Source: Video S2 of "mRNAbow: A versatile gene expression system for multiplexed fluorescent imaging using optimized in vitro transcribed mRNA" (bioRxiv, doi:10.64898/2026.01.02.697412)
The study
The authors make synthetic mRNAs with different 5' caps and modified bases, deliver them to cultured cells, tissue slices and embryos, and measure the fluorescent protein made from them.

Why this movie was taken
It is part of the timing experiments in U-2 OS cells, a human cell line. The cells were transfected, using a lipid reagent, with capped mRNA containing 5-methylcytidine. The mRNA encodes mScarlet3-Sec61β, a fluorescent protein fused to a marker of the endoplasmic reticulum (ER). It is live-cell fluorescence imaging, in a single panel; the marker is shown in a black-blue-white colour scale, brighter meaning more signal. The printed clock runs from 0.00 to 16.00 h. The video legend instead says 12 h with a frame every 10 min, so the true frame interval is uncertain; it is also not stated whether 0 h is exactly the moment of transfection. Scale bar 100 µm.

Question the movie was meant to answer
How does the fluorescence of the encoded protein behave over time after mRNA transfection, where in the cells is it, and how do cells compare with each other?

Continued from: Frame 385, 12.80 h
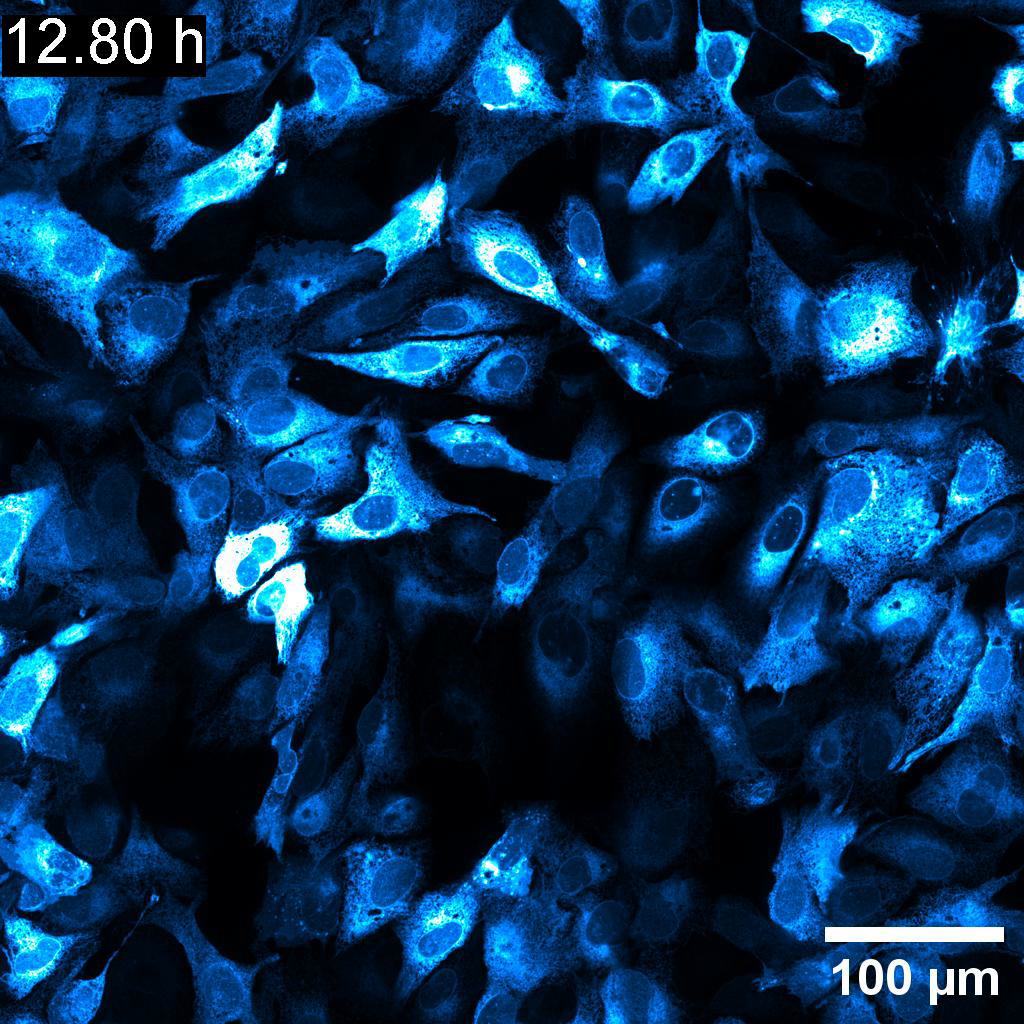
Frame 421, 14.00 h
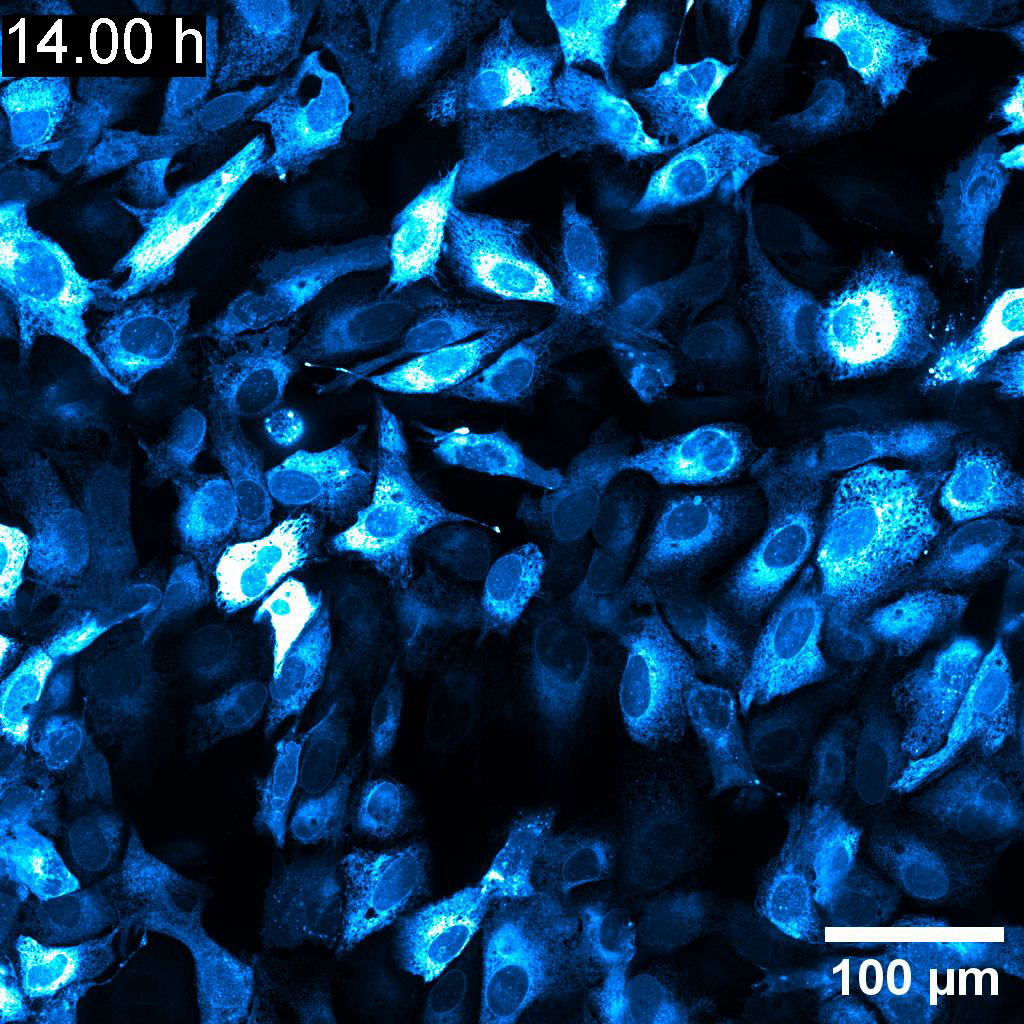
A moderately expressing cell above the compact pair appears to enter mitosis. It is spread with a nuclear rim at 13.4 h, loses the rim by about 13.5 h, pulls in by 13.7 h, and by 14.0 h is a smooth sphere with ER in bright clumps around dark gaps. Gradual rounding without surface blebs matches the cells that divided earlier; loss of the rim suggests nuclear-envelope breakdown. The clumps are probably the base of a rounded cell cut by a focal plane near the substrate. Death is not yet excluded.

The large-nucleus cell takes a different course. Its spiky body breaks into bright round fragments by about 13.2-13.7 h, and by 14.0 h only scattered pieces remain beside an incoming bright cell. No daughters form, so death is now the best reading.

Elsewhere, cells hold or raise their mScarlet3-Sec61β. The large cell at the left edge brightens while staying broad, which suggests continued accumulation, though its sharper nuclear rim suggests focus contributes. The bright former neighbour of the large-nucleus cell pulls its ER into a saturated mass around the nucleus, where packing confounds output.

Retracting cells thin their ER-filled processes: one leaves only a fine, bright-tipped strand, and the elongated cell above centre loses its visible ER bridge to a distant bulb, left dim and spotted.

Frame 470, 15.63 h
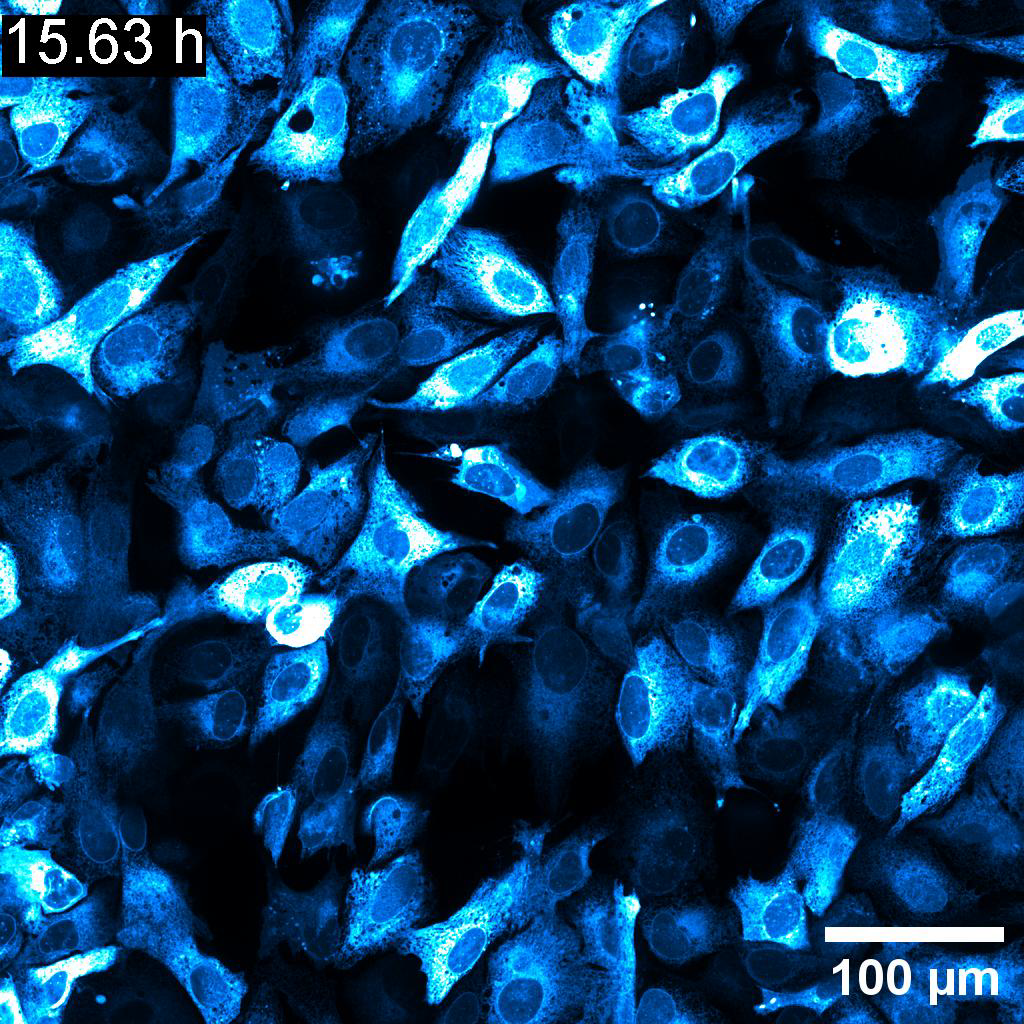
The small sphere above the compact pair completes mitosis while carrying the reporter. It becomes two separate bodies by about 14.5 h, roughly 45 min after rounding; they enlarge by 14.8 h and spread as two ER-containing cells by about 15.1-15.4 h. Division shares out the existing protein, so a drop in signal per cell need not mean degradation.

A moderately expressing elongated cell higher up probably dies. It is still spread with an intact ER network at 15.5 h, then within about 4-6 min, near 15.6 h, it collapses into a cluster of round, partly hollow ER-containing blebs. Dividing cells in this field round smoothly over tens of minutes into a single sphere, so this abrupt blebbing fits apoptosis much better than mitosis.

Most other cells hold or gain ER signal, suggesting production still matches or exceeds loss, with shape and focus contributing. The lower compact cell retracts its process and rounds up, yet keeps a visible nucleus. Its partner becomes less saturated, probably through ER spreading or a focus change.

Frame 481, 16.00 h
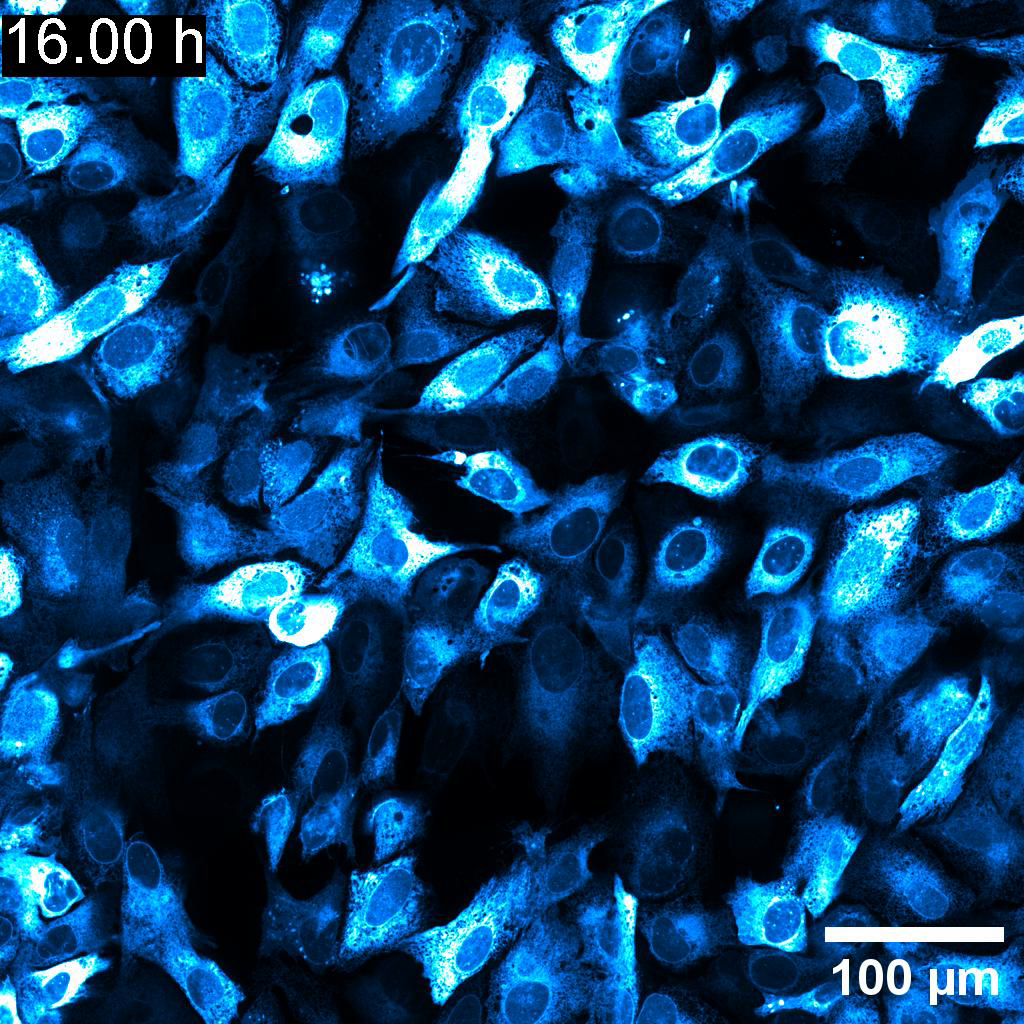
The population ends the recording still holding its mScarlet3-Sec61β, with no general decline. Over this short interval, changes in cell shape outweigh any change in output. The upper-left elongated cell withdraws its pointed end and its ER packs into a brighter body. The lower-left cell with the long process does the opposite: the process dims and separates visibly from a cell body that also loses peak signal, through ER redistribution or a focus change.

The blebbing cell higher up remains a cluster of separate bright vesicles that jostle and draw into a rosette over more than 20 min. It forms neither one smooth sphere nor two daughters, which keeps apoptosis the likely reading, though no death marker confirms it. In a nearby spread cell, bright lines sharpen across a darkening nucleus, probably nuclear-envelope folds coming into focus.

Sixteen hours therefore show staggered onset, lasting ER targeting and large cell-to-cell differences, but not when translation stops: persistent protein could outlast its mRNA, and saturation hides the brightest cells' output.

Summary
U-2 OS cells translate the delivered mRNA in the cytosol and insert mScarlet3-Sec61β into the ER membrane, so fluorescence reports accumulated, mature protein. No protein is detectable at 0 h. The first cell becomes faintly visible by about 1.2 h, about ten by 2.3 h and more than twenty by 3.4 h, and more keep appearing past 9 h. The delay probably combines uptake, endosomal escape, translation and chromophore maturation. Unequal, staggered mRNA release probably explains much of the spread between cells.

The protein marks a cytoplasmic meshwork and nuclear rims from the first hours. Field-average signal climbs almost steadily from about 8 to 15 h, roughly doubling between 9.4 and 14.0 h on the display scale, with no general decline by 16 h. Meanwhile the ER follows cell shape: spreading thins it and rounding packs it, which limits brightness as a measure of single-cell output. Three cells clearly divide while expressing, separating at about 6.3, 8.0 and 14.5 h, and a fourth probably does. Five probably die, all after about 11 h.

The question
The movie answers it partly. Onset and overall rise are clear (0.00, 3.40, 7.40, 10.60 and 14.00 h), and so is persistence (16.00 h). ER localisation is clear from the meshwork and nuclear rims, best at 7.40 h. Cell-to-cell differences are also clear: at 10.60 h the compact pair saturates the display while other cells are barely visible, and faint cells remain at 16.00 h.

The movie does not give a peak, the decay or when translation stops, because the signal is still high and protein can outlast its mRNA. Saturation, focus and cell shape confound rates. The clock conflicts with the legend; rounded mitotic phases of roughly 30-45 min on the clock are plausible for human cells, whereas 10 min frames would make them hours, which favours the clock without proving it. One condition cannot show what 5-methylcytidine contributes.

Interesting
1. Nuclei look lit in the brightest cells, such as the compact pair at 10.60 h, but dark in many weak expressers. Out-of-focus ER is likely, since hazy nuclei elsewhere regained dark interiors. Uninserted fusion or cleaved mScarlet3 entering the nucleus is possible. Confidence is low; confocal stacks with a DNA dye, photobleaching and a western blot would test it.

2. Expressing cells keep dividing, and both daughters keep the ER reporter. The divisions are fairly certain; equal sharing is unmeasured. Division could thus lower signal per cell without degradation. Tracking with a DNA marker and summing signal over whole cell volumes would test this.

3. Probable deaths take different forms. A dim cell (11.2-11.6 h) and a moderate one (from 11.77 h) break their ER into puncta as the nucleus shrinks; a bright compact cell (12.3-12.6 h), the large-nucleus cell (12.3-14.0 h) and an elongated cell (15.6 h) collapse and fragment or bleb. Since dim and bright cells die while brighter ones survive, load alone is unlikely to be the cause. Lipid toxicity, RNA sensing, phototoxicity and background death remain possible. Caspase and membrane-integrity dyes, with lipid-only, non-coding-RNA and unilluminated controls, would separate these.

